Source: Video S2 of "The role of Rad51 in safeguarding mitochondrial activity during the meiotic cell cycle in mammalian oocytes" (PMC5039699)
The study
The authors inject double-stranded RNA against Rad51, a DNA recombination and repair protein, into the cytoplasm of germinal vesicle (GV)-stage oocytes from three-week-old ICR mice, and test what Rad51 does during meiotic maturation in culture. Oocytes injected with GFP dsRNA are the control, filmed in a separate movie.

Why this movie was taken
To track changes in form and the speed of maturation in the Rad51 dsRNA-injected group. A single field of about 18 denuded oocytes is filmed in greyscale transmitted light, with no fluorescent marker, on a JuLI microscope inside an incubator (37 °C, 5% CO2). For maturation, oocytes were kept in M16 with the meiotic inhibitor IBMX for 8 h and then moved to plain M16; the exact start of filming relative to this change is not stated. One image every 5 min for 36 h (432 frames). No clock or scale bar is visible in the first and last frames.

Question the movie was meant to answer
How do oocytes injected with Rad51 dsRNA behave during in vitro maturation, in their cytoplasm and in meiotic division, and when?

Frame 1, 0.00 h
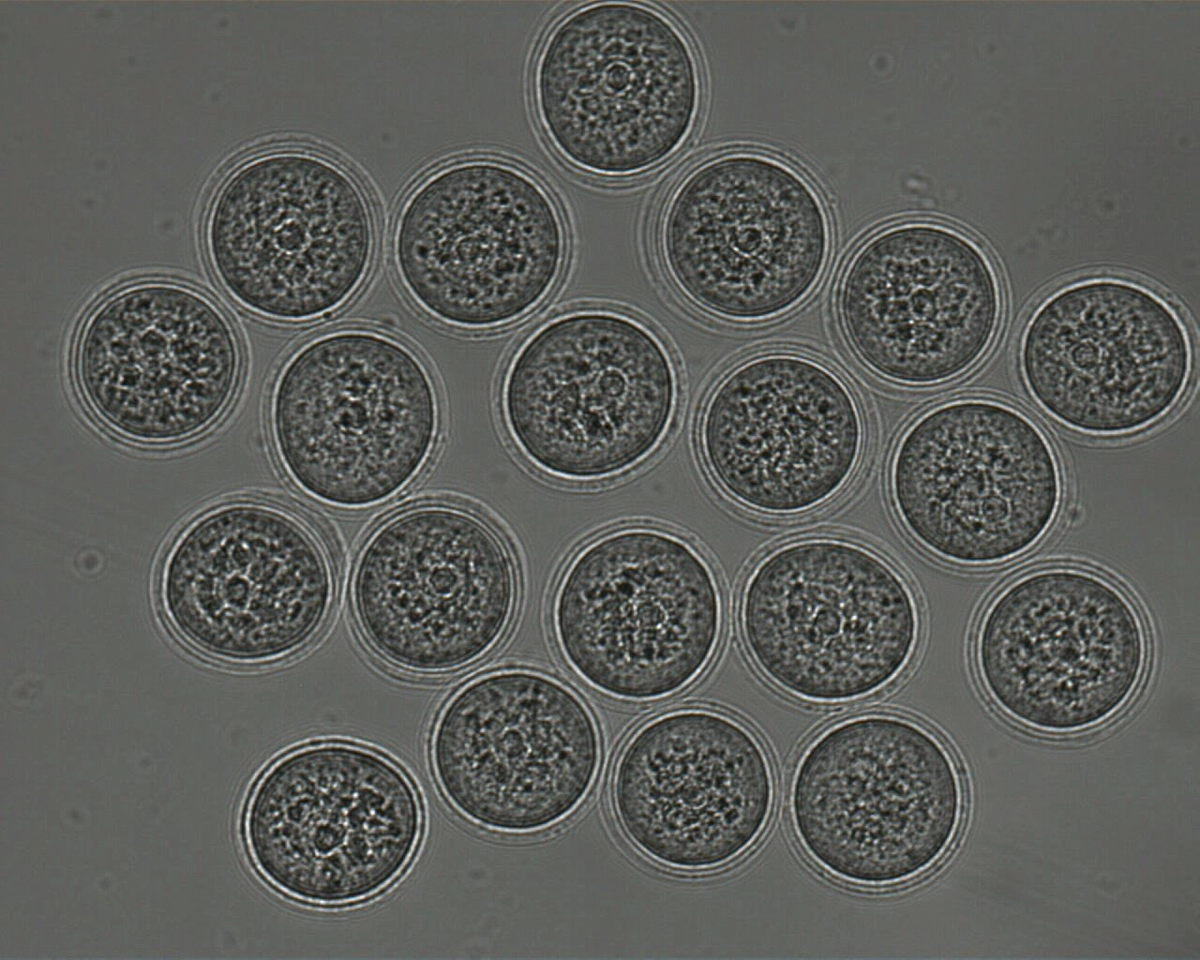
These fully grown mouse oocytes, stripped of cumulus cells, are mostly still in prophase I arrest: many show a small round nucleolus, the landmark of an intact germinal vesicle (GV), and none shows a clear polar body. In a few, such as the upper oocyte in the close-up, no nucleolus can be made out; the GV may lie out of focus or may already have broken down. Each oocyte nearly fills its zona pellucida, and its granular cytoplasm, probably rich in organelle clusters and vesicles, is evenly spread, with no obvious shrinkage or fragmentation.

In mouse oocytes, high cAMP, which IBMX preserves by blocking phosphodiesterase, keeps CDK1–cyclin B inactive. Once cAMP falls, CDK1 drives GV breakdown, a spindle assembles and moves to the cortex, and an asymmetric division expels the first polar body before arrest at metaphase II.

Rad51 dsRNA should destroy stored Rad51 transcripts, although existing protein may persist. Meiotic recombination was completed before birth, so the experiment probes a later need for Rad51, perhaps in DNA repair or cytoplasmic health. The readouts are nucleolus loss, polar body extrusion and cytoplasmic organization; knockdown itself is invisible here, and any effect needs comparison with the GFP dsRNA movie.

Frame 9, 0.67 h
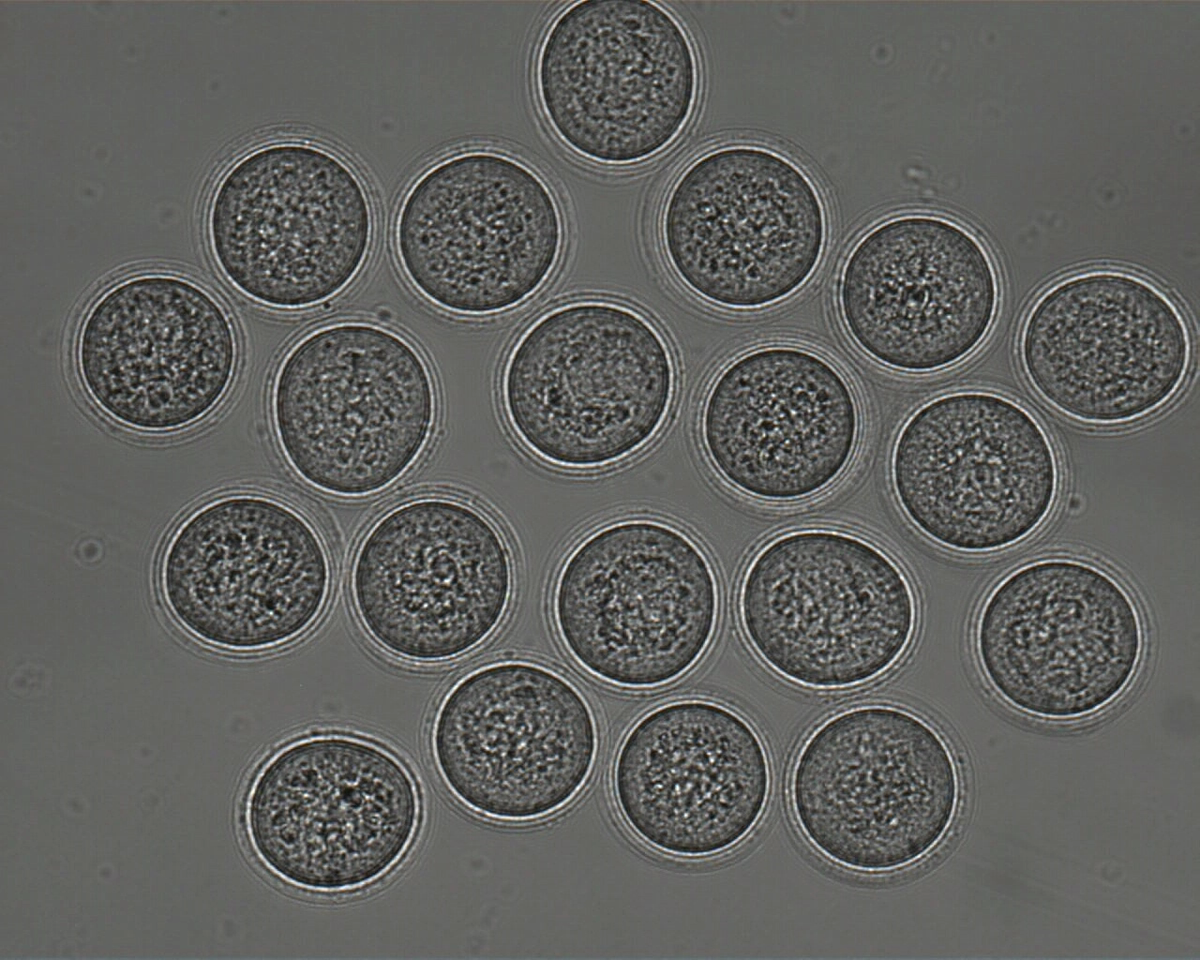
The oocytes appear to be leaving prophase I together: nucleoli that marked intact GVs at the start have faded, and by 0.67 h almost none can be made out. The loss is staggered. The topmost oocyte loses its nucleolus within about 20 min, while the central one keeps a sharp nucleolus until about 0.33 h and loses it by 0.58 h, leaving a smoother patch beside coarse granules, probably where the GV lay. Rising CDK1–cyclin B activity would dissolve the lamina and nucleolus and let nucleoplasm mix with cytoplasm. The focus also shifts, making granules look finer, so individual timings are uncertain.

In other mouse oocytes, GV breakdown typically follows inhibitor removal by one to two hours, so IBMX was probably washed out before filming began. Rad51 dsRNA evidently does not block this entry into meiosis, if the nuclear reading is right. No polar body, cytoplasmic shrinkage or fragmentation is visible; spindle assembly, which this imaging cannot resolve, should come next.

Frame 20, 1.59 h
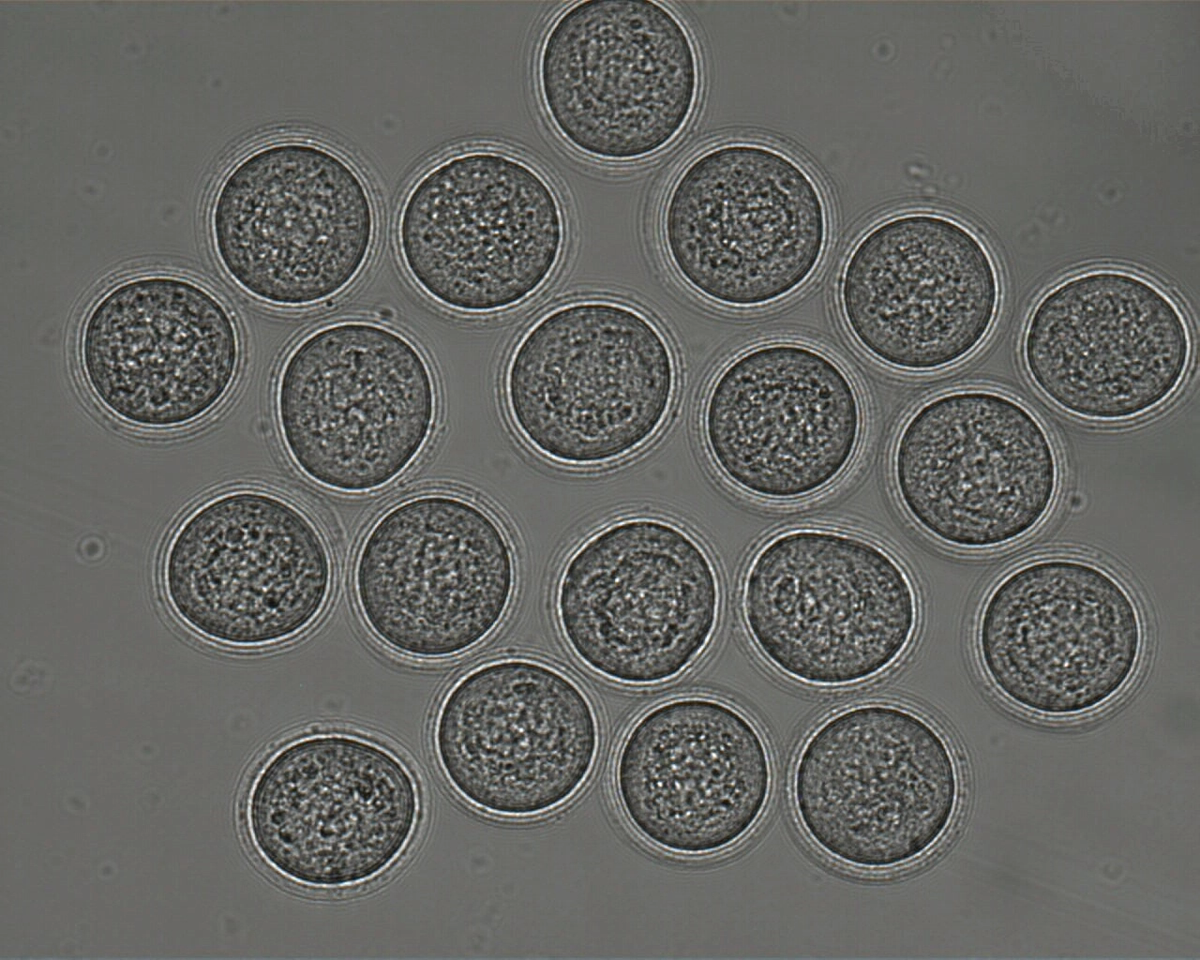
The oocytes are now probably in early prometaphase I, reorganizing inside without dividing. No nucleolus has clearly reappeared, which favours real GV breakdown over a passing change of focus. In the central oocyte, the smoother patch left by the GV fills with granules, and the coarse granules beside it become less conspicuous, as expected when nucleoplasm and cytoplasm mix. Several others also look more finely and evenly grained, though slight refocusing could contribute.

In other mouse oocytes, microtubules now gather around the condensed chromosomes and slowly form a bipolar spindle, while mitochondria and ER collect around it; neither is resolved here. The lowest oocyte carries a dark clump near its cortex that is most distinct around 1.0–1.2 h and weaker by 1.59 h, probably vesicles or organelles clustering and then dispersing or leaving focus. Outlines stay smooth, with no polar body, shrinkage or fragmentation, so no gross cytoplasmic defect is visible after Rad51 dsRNA so far.

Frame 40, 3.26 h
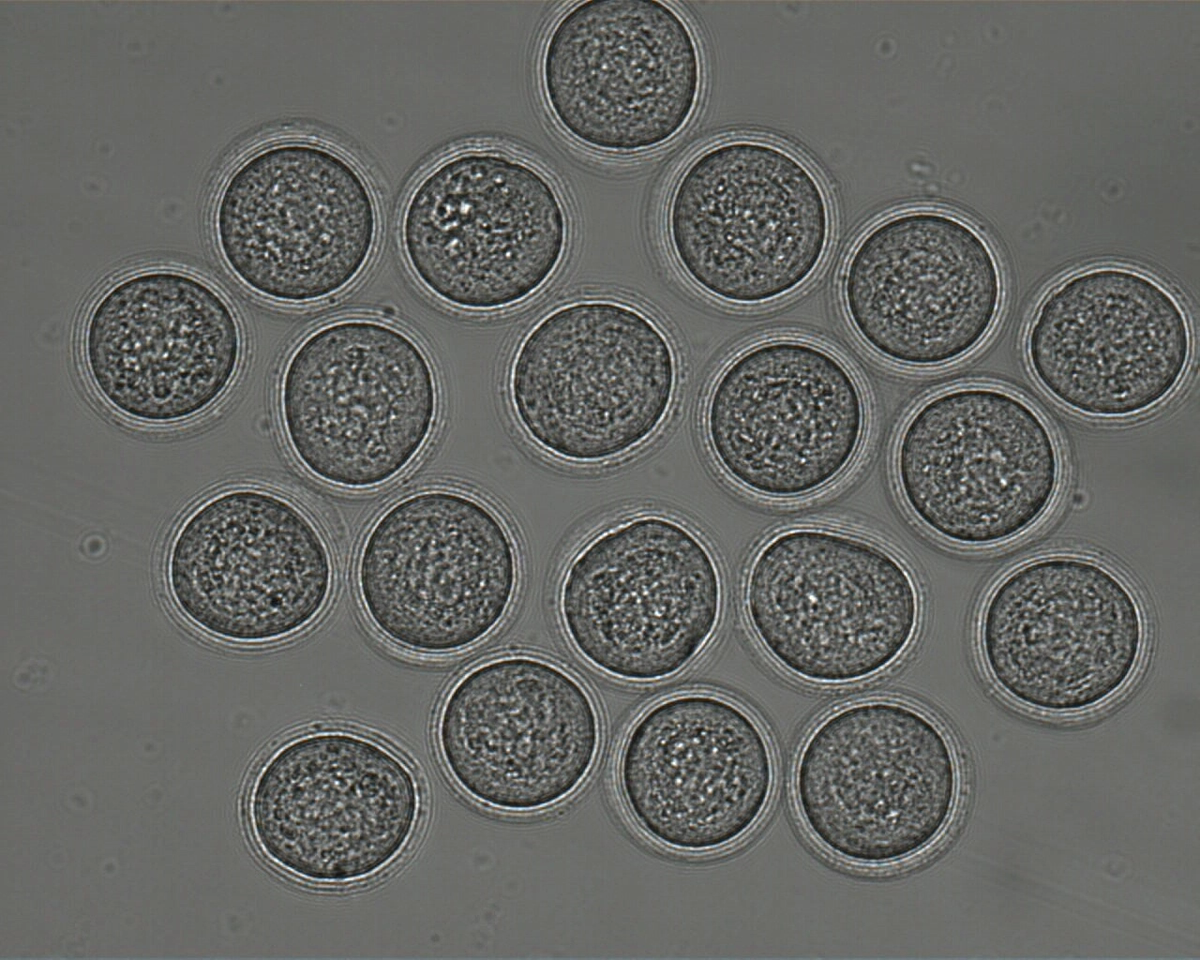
Most oocytes are probably still in prometaphase I: none has extruded a polar body, and nucleoli remain absent. In other mouse oocytes, spindle building and migration to the cortex take many hours, so this quiet phase is expected. The central oocyte's granules become finer and more evenly spread, consistent with continued mixing after GV breakdown.

One upper-row oocyte departs from this pattern. From about 2.4 h it gathers refractile bodies on one side, and by 3.26 h they form an eccentric cluster of fewer, larger droplets. These could be vesicles or lipid droplets clustering and perhaps fusing, an early sign of cytoplasmic disorder; contrast alone cannot identify them. The cluster grows over several frames while its neighbours lack one, so refocusing alone is unlikely.

The oocyte below centre becomes more angular and separates slightly from its zona, suggesting local changes in cortical tension or volume. Without the control movie, neither change can be attributed to Rad51 loss rather than injection injury or variable oocyte quality.

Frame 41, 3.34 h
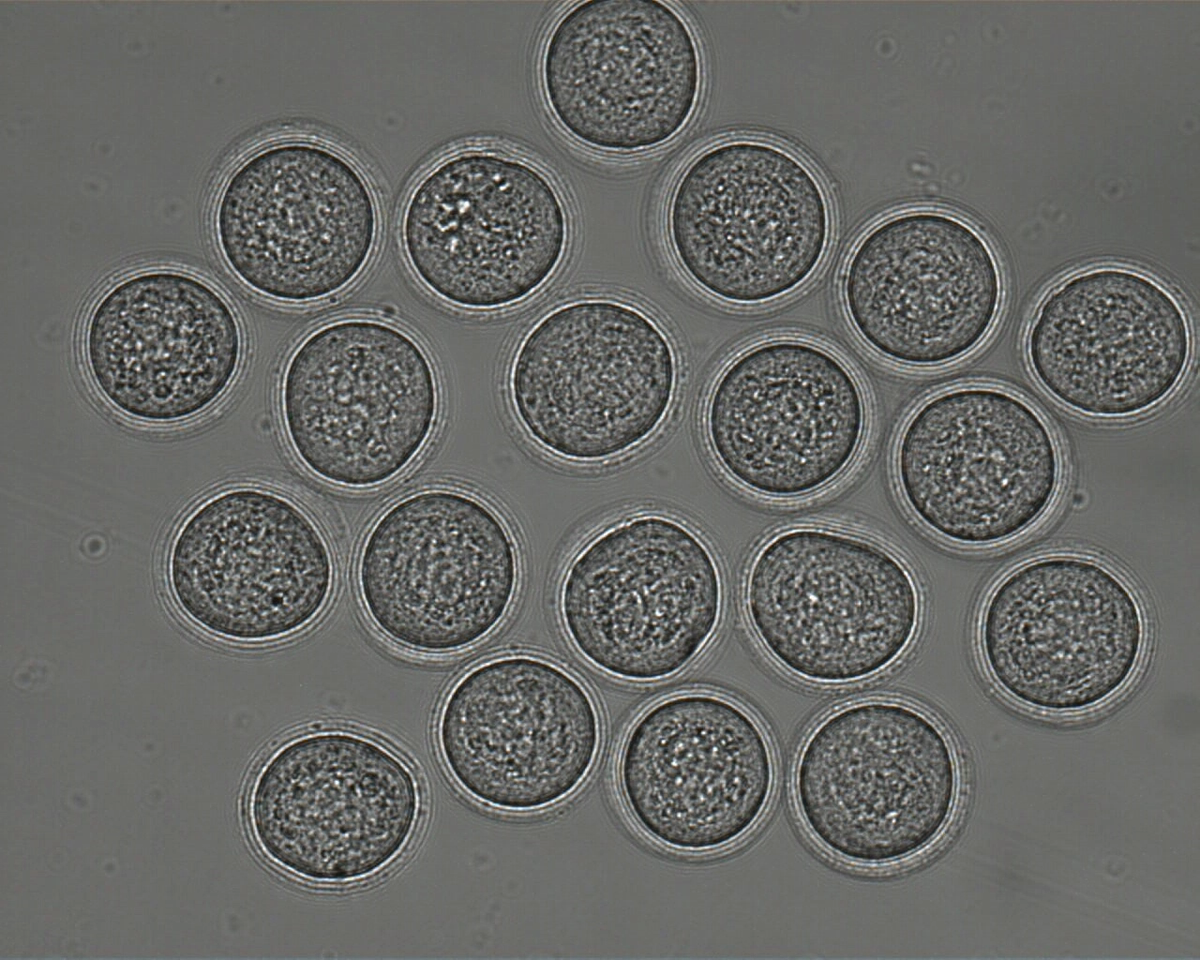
The oocytes do not visibly advance in these five minutes. They are probably still building the meiosis I spindle, and none bulges at the cortex or extrudes a polar body. Their granules shift only slightly and in no shared direction. In other mouse oocytes, actin and myosin keep organelles stirring like this, but small focus changes could look the same.

The upper-row oocyte keeps its eccentric cluster of refractile bodies. They change a little in shape and spacing but do not spread or clearly fuse, so the cluster outlasts a single frame and is not a passing optical flicker; five minutes cannot show whether it is stable. A neighbour at lower left likewise keeps a single dark inclusion near its cortex, possibly a vesicle or organelle aggregate. The angular oocyte below centre also holds its shape, with no further shrinkage. Nothing new here can be linked to Rad51 loss.

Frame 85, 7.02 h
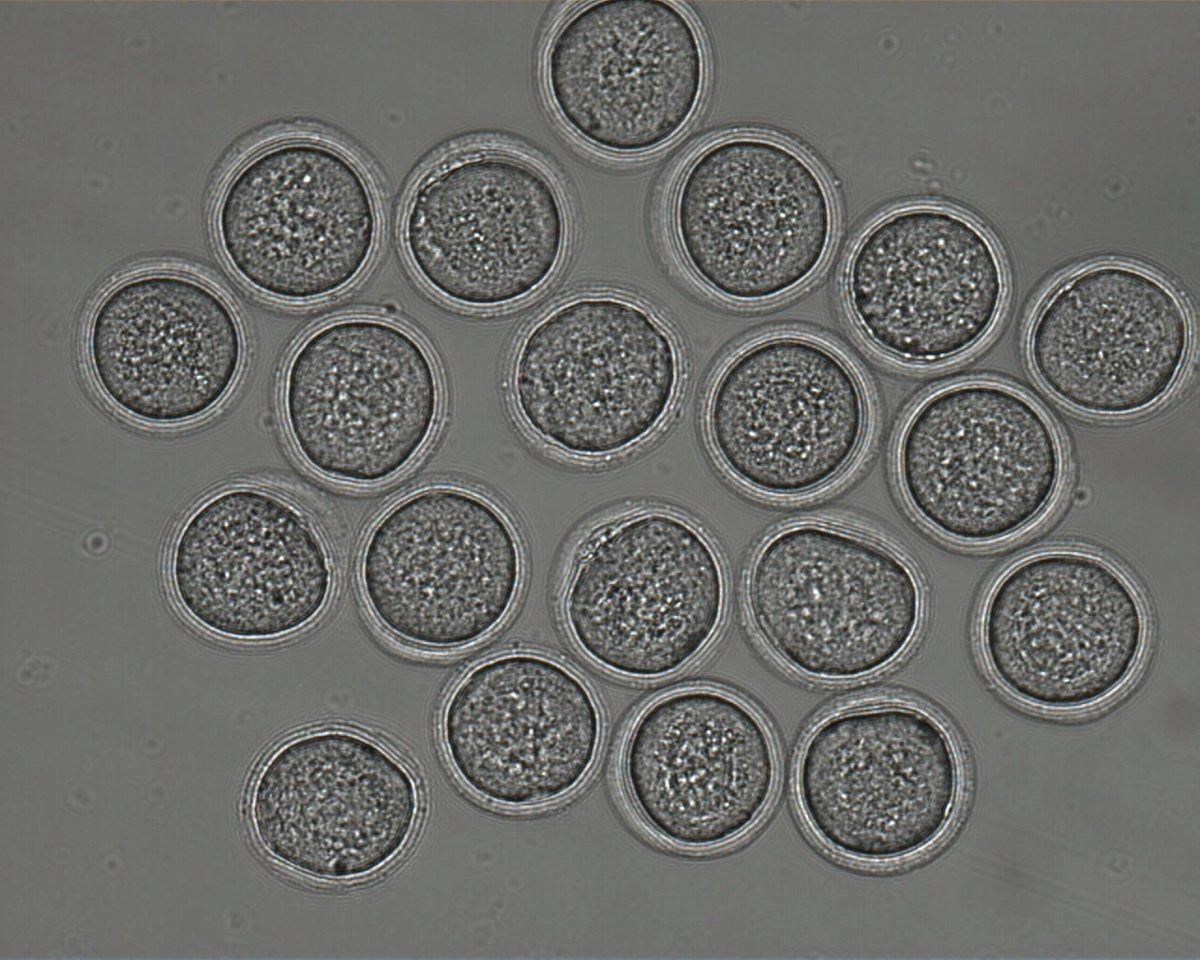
Most oocytes probably remain in meiosis I, with round outlines and no definite polar body. Inside, their coarse granules come to lie mainly in the middle, leaving a finer-grained rim, and granule movement between frames is about twice as strong at the centre as near the cortex by 7.02 h. In other mouse oocytes, mitochondria gather around the spindle once it is assembling (PMC6959240), which could produce this pattern. The GFP dsRNA control shows a similar bias toward the centre, so it is not by itself a Rad51 effect.

The cortex of a few oocytes also changes. The oocyte below centre stays flattened on one side, and from about 4.1–4.6 h small refractile bodies lie in the gap beneath its zona. They are smaller and less regular than an intact polar body, so shed cytoplasm, blebbing or leakage at the injection site are more likely. The upper-row oocyte's droplets reach its margin by 3.7–4.6 h and remain there as a thin refractile strip, so they probably ended at or outside the surface rather than dispersing. Its cortex flattens beside them, as does that of an oocyte in the lowest row by 7.02 h. Control oocytes also have flat sides at this stage, so flattening alone does not mark a defect.

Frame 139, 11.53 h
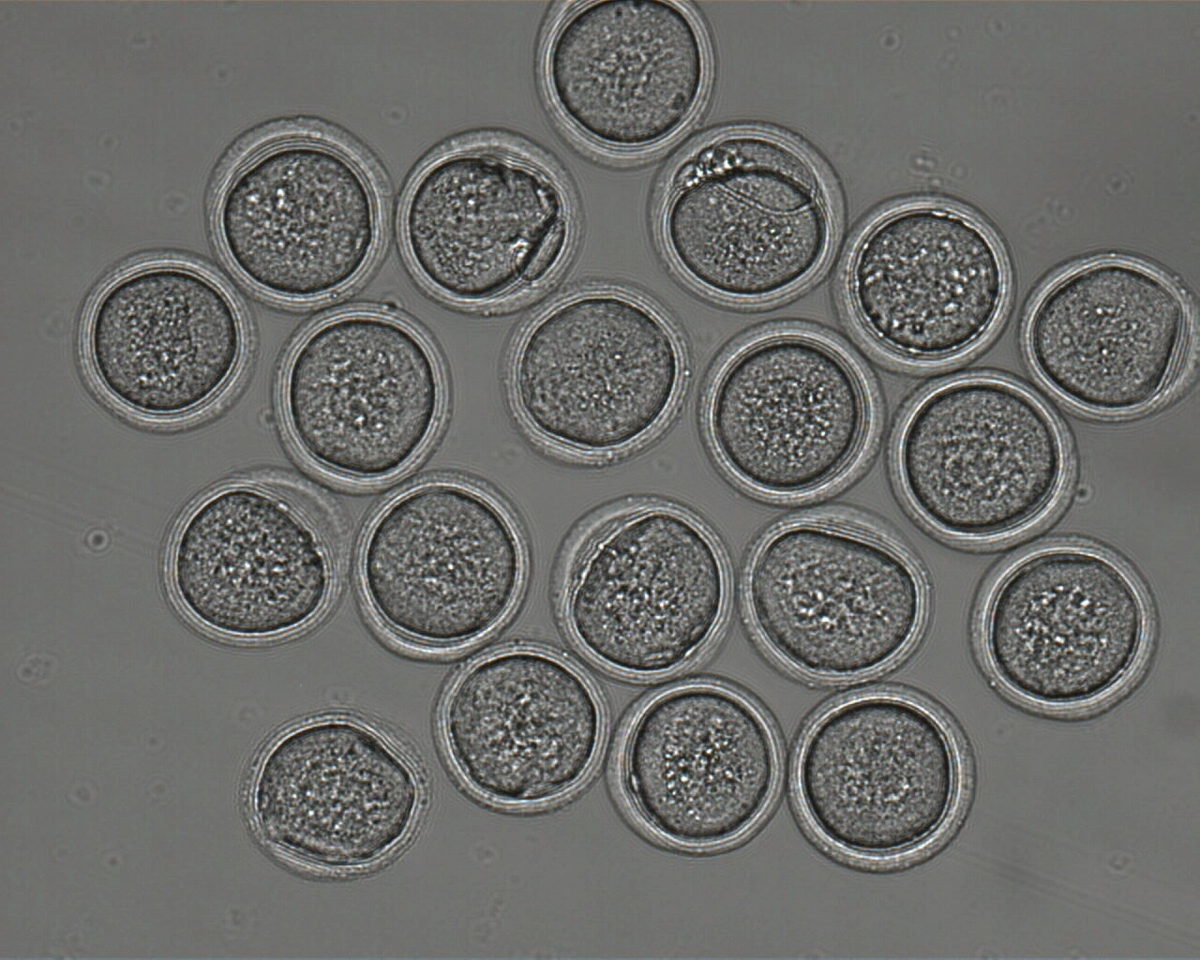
Two upper-row oocytes contract abruptly and cut off cytoplasm, while the others stay whole. The right-hand one is round at 9.27 h, narrows from about 9.7 h and is covered by folds and blebs on one half by 10.02 h. By 10.6 h it is a smooth, smaller body beneath a wide cap that holds refractile fragments and a large, thin-edged lens. The left-hand one is smooth until 10.3 h, then raises a small round bulge that is pinched outward beside a cleft by 11.1–11.5 h. A faint straight streak runs from this body into the oocyte, possibly the spindle midzone. The left-hand sequence resembles polar body extrusion; the right-hand cap is too wide for that and suggests misplaced cytokinesis or fragmentation after broad actomyosin contraction. Neither spindle nor chromosomes can be seen.

In the GFP dsRNA control, nucleoli fade at the same early stage and 23 of 25 oocytes start to extrude a polar body between about 6.9 and 11.1 h, if that movie also has five-minute frames. Only two of 20 have started here, so the Rad51 dsRNA group is late. One field per group cannot exclude batch or injection effects.

Flattening is partly reversible: the lowest-row oocyte rounds up again, while the far-right one flattens from 9.27 h.

